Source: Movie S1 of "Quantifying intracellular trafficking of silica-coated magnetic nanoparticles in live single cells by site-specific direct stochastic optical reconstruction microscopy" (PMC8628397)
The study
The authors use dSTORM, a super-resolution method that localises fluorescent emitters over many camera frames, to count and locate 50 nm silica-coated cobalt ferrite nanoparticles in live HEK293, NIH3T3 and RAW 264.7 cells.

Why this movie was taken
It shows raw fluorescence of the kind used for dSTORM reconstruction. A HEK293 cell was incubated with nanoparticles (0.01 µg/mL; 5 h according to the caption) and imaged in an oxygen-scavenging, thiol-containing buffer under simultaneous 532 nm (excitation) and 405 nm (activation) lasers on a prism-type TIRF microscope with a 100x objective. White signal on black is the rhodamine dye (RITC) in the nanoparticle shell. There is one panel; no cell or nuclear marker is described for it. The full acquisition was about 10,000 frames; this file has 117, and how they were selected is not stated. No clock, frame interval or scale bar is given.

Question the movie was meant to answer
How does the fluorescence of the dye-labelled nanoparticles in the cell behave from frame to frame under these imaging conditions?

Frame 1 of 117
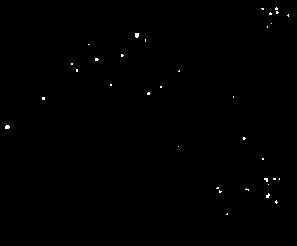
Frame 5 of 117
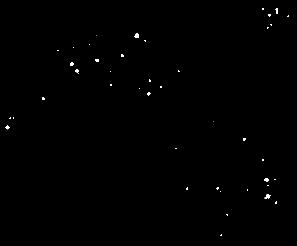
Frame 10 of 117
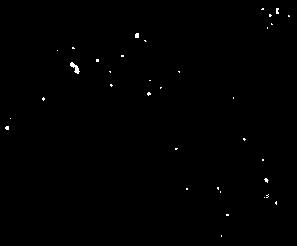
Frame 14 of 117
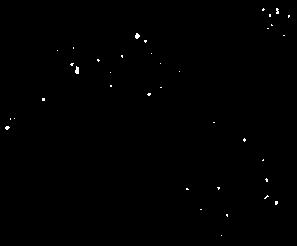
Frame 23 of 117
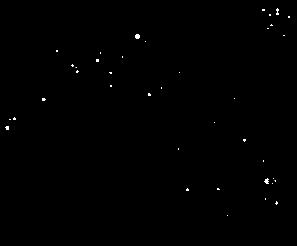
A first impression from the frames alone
A bursting particle whose position scatters sideways more than its neighbours. Nearly all sites hold fixed relative positions, but this emitter reappears at slightly different lateral positions. It lies to one side at frames 5, 10, 30, 50, 54 and 107, and to the other at 17, 37, 57, 60 and 93, with intermediate positions elsewhere. The scatter goes back and forth, so the steady field-wide drift does not explain it. The emitter also bursts strongly and goes fully dark. Two or more unresolved particles taking turns could produce this. A tethered vesicle jittering and bobbing in the evanescent field would give both the wandering and the bursts, making this the best candidate in the movie for real local motion.

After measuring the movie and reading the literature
"Wandering" dot is probably several blinking particles
One glowing dot in a cell really does jump sideways more than most, probably because several fixed dye-labelled particles about a third of a micrometre apart blink in turn, although this movie alone cannot rule out one particle moving along an arc or hopping.

Two things could not be settled. No raw grey levels or frame clock exist for this file, so a moving particle cannot be timed; and in model comparison one particle moving on an arc fits the positions at least as well as several fixed blinking ones. My preference for fixed particles therefore rests on the movie together with the paper's figure.

What is seen, at one site in one cell: the dot is lit in 57 of 117 frames and scatters by 0.93 px sideways after drift correction, against about 0.15-0.35 px at most compact isolated dots. Any of four single neighbours used as reference gives the same value. Its 28 dim flashes prefer two places about two pixels apart, and all positions hug an arc with an empty centre. The first reader was right about the scatter, but not that this site is alone: 3 of 9 other tested sites favour two groups, and one scatters more.

The proposed wandering over a small area is not supported: disc-filling motion gave 0 close matches in 2280 simulated draws, and a simple tether none in 120. Positions in consecutive file frames show no detectable memory, and 10 of 29 consecutive pairs jump from one end to the other. Mid-position flashes are larger, as blends would be, though less so with a neutral window.

Several results went against my reading. Hand-placed fixed particles never met all four criteria together, while a tuned arc mover did in about 10% of runs. With random placement, 2, 3 and 4 fixed particles did match closely, in 21, 48 and 54 of 2280 draws, and three gave the closest draw of all; hopping matched in 61, and arc motion in 335-387 with geometry taken from the data.

The figure tips the balance. In Fig. 1a, the same cell, wide-field shows one dot here and dSTORM a cluster of three or four spots. Its upper pair agrees by eye with the movie's two places; its lower spot never lights in this movie. The text and the Fig. S7 legend describe separating unresolved particles by switching. Figs 5 and 6 add nothing on this site.

Inferred, not shown: that each spot is a fixed separate particle, how many there are, and the 330-370 nm spacing. Most likely this is the method's ordinary working principle at a site already resolved in the paper; a jumping centre in switching data should not by itself be read as motion.

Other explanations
One particle moving on an arc (e.g. a vesicle rim): matches the arc, y spread and, with brightening at mid-arc, area; highest match rate (335 and 387 of 2280) under a data-informed prior. A hand-tuned version met all four criteria in 10-11% of runs when fixed models met them in none. Against: several dSTORM spots, no frame memory, end-to-end jumps, and the need for ad hoc dwell and brightness. About 10%. One particle hopping between two places: 61 of 2280; with the earlier hand-set version, mid-spots were rarely large enough (0-40%) and y SD 0.66 was never reached. About 7%. Tethered or disc-confined vesicle filling an area (the first reader's version): 0 of 2280 close matches even with a brighter middle, 0 of 60 at each of two settings for disc and tether. About 2%. Noise, compression or drift: disfavoured by the controls. About 1%. Dipole or defocus shifts: untested; about 2%.

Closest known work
PMC8628397 (source, opened) is nearest: states the mechanism and shows this site as several dSTORM spots; left as new is only the per-frame measurement of this site's apparent wandering. PMC6760159 (passages opened): fitting overlapping emitters and the artefacts of single-emitter fits; a method tested on two simulated emitters and on filaments, not nanoparticles in cells. PMC7529757 (passages opened): overlapping trajectories in one diffraction spot; a method. PMC6350623 (passages opened): silica-coated iron particles in lysosomes, much larger, no switching-position analysis. PMC9684143 (abstract only): grouping repeated blinks into emitters.

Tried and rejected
Rejected: single position cluster, disc-filling motion, tether, residual drift. Failed to support my reading: hand-placed models of 2, 3, 4 and 5 fixed emitters; the two-emitter arc match in a check covered only split and arc (8% and 2% of runs), not the y spread. Undecided: number of emitters (fixed-width mixtures favour about 3-5 components). Elongation of bright spots was not distinctive (1.13 against 0.75-1.37). Unrunnable: fits to raw grey levels, real time, glass-fixed particles and a two-colour label.

